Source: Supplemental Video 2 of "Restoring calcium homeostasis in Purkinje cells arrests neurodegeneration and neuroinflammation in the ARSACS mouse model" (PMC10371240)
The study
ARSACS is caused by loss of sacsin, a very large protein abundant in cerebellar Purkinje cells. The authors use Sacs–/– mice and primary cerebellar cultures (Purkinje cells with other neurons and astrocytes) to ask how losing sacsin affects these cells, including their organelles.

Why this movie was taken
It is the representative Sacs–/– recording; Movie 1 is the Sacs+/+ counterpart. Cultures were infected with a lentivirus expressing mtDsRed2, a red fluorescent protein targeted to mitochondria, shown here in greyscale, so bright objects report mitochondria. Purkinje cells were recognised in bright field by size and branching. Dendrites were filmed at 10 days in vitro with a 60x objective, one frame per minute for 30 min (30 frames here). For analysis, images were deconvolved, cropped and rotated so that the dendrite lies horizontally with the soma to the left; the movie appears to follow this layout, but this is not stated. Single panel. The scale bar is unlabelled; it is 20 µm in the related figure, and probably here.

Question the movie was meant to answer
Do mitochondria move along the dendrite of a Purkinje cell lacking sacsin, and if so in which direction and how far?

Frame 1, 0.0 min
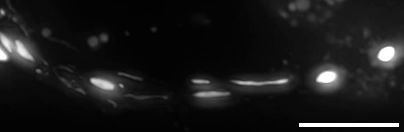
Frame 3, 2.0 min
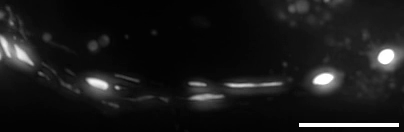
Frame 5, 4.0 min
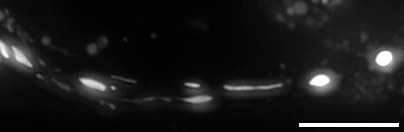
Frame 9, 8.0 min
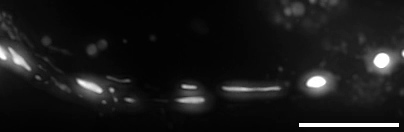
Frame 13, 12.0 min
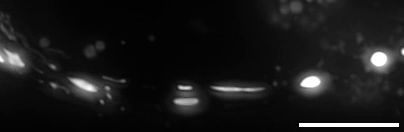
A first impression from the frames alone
A thin mitochondrion slides past a neighbouring punctum, giving evidence of independent motility inside the creeping shaft. Seen: at 0 min this thin rod lies distal to the punctum, which sits near the rod's proximal end. By about 10 min the rod runs alongside the punctum's position, and at 24-29 min the punctum lies near or beyond the rod's distal end. Read by eye from the contact sheets with a 20 µm bar, the rod's centre shifts about 7 µm somaward in the raw view and the punctum about 4 µm. The rod's position relative to this near neighbour therefore changes by roughly 3 µm. Its apparent length also falls from nearly 5 µm to under 3 µm. The notes mention only a brief shortening of this organelle, yet its displacement matches the largest ones listed. Inference: uniform pulling of the shaft cannot make one organelle pass another about 2 µm away. This makes it a better local test of motor-driven movement than distances measured against off-shaft bodies.

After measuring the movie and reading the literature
A mitochondrion slides past its neighbour, cause unresolved
In one sacsin-lacking nerve-cell branch that was creeping toward the cell body, one thin mitochondrion slowly slid past a small neighbouring one, but the movie cannot show whether it moved by itself or was carried unevenly.

First, what this movie cannot test. There is no membrane marker, no depth information, no motor or contractility inhibitor and no second Sacs-/- cell. Whether the two mitochondria share one process, and what moves them, is therefore open.

What is seen is one pair in one cell, followed through 30 of 30 frames. A thin mitochondrial rod moves 35 pixels somaward while the punctum beside it moves 16. With the assumed 20 um bar these are 7.0 and 3.3 um. The rod's proximal end goes from 0.6 to 3.3 um on the soma side of the punctum, and its distal end from 4.0 um beyond it to 0.7 um on the soma side. The rod also shortens from 4.6 to 2.6 um, which adds to the distal slip but cannot make the proximal slip. The first reader's observation stands. The absolute scale may not: comparison with the kymograph in Fig. 1B suggests the bar is 10 um, which would halve all distances and speeds.

The reader concluded that the rod moves independently. Uniform pulling is indeed excluded by the slip, but creep here is not uniform. In frames 14-30 the rod's centre matches 3 of 5 distal shaft objects and is faster than the other two and than both ovals proximal to it. Local interpolation predicts -0.03 to -0.13 um/min at the rod, against -0.20 for its centre and -0.14 for its proximal end; the punctum, at -0.06, lies within its own predicted range. I first argued that the punctum was the one lagging; this test does not support so firm a statement, and I withdraw it.

The slowness argues against ordinary transport: no runs in 29 intervals, and at most about 15 um per hour, inside the published bulk range of 1-50 um/h and far below 0.1-1 um/s (PMC3823856). Bulk retraction with position-dependent speed is known in axons (PMC5544698). Uneven creep plus shortening is my best explanation (about 45%), with independent sliding (25%) and separate processes (20%) both alive.

Other results against a neat story: step correlations with the shaft are absent but noise-limited; nearby dots do not move as one group; a vanishing thread at frames 12-13 does not coincide with the punctum's best break at frame 8.

In the one wild-type movie, one inspected pair also slips over a nearly static background, so slip is not specific to sacsin loss. The paper reports movement and track length, and probably plots the creep as retrograde movement, but does not describe this slip in what I read. Shaft motion should be measured before displacement is called transport.

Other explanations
1. Independent (motor-driven) sliding of the rod, about 25%. For: rod centre exceeds local creep with both references; step correlation with other objects is absent. Against: ~0.2 um/min or less, about 12-15 um/h (half that if the bar is 10 um), against 0.1-1 um/s for kinesin/dynein (PMC3823856); no runs in 29 intervals; one-minute sampling could hide short runs. Shortening inflates the centre speed.
2. Rod and punctum in different processes or depths, about 20%. For: the punctum, the oval's distal tip and two dots are all slow after frame 13. But the four are not a rigid group: net background-corrected shifts are about -0.2, +0.2, +0.9 and -0.4 um, so a single anchored cluster is not shown. Against: rod and punctum keep similar speed to frame 13.
3. Shape change or loss of distal end only, about 7%. Shortening is real; the 2.7 um proximal slip is not explained.
4. Punctum changes identity, about 3%; one continuous spot in 30 of 30 frames.
5. Stage drift: rejected; acts on both.

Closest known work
Nearest opened: PMC5544698. Docked mitochondria and microtubules move in bulk; nocodazole causes bulk retraction of distal axon (growth cones ~27 um/h), stationary nearer the soma; fast objects are defined as those that cross slower ones. Same: slow bulk motion that varies with position. Differs: axons; no side-by-side slip in a creeping dendrite in the passages read.
PMC3823856 (opened): docked versus fast mitochondria; 0.1-1 um/s against 1-50 um/h. Same: our rod's speed is in the slow range. Differs: Drosophila axons, elongating.
PMC8423438 (opened in part): motile and stationary mitochondria in cortical dendrites. Differs: no shaft creep.
PMC4749546 (not opened, opening): dendritic mitochondria settle with age.
PMC9437860 (not opened, opening): sacsin affects microtubule dynamics and lysosome transport.
Left as new: only one documented slow slip in one Sacs-/- dendrite, not a mechanism.

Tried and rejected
My earlier claim that the rod keeps pace with 'the shaft' and the punctum is the abnormal one: withdrawn, because only 3 of 5 distal objects match and the local interpolation disagrees. 'Anchored cluster': narrowed, because the dots do not move as one. Tether snapping: a thread's signal falls 16.8, 3.5, 0.5 over frames 11-13, but the punctum's best break is frame 8, the rod-length break frame 11, and the proximal-end slip barely improves with any break (SSE ratio 0.93), so no causal claim. Half-maximum rod segmentation failed on beading; first tracker crashed. Wild-type NCC tracking was weak (0.65); threshold edges agree in direction but sometimes merge neighbours. Oval distal-tip speed depends on threshold (-0.02 to -0.05).

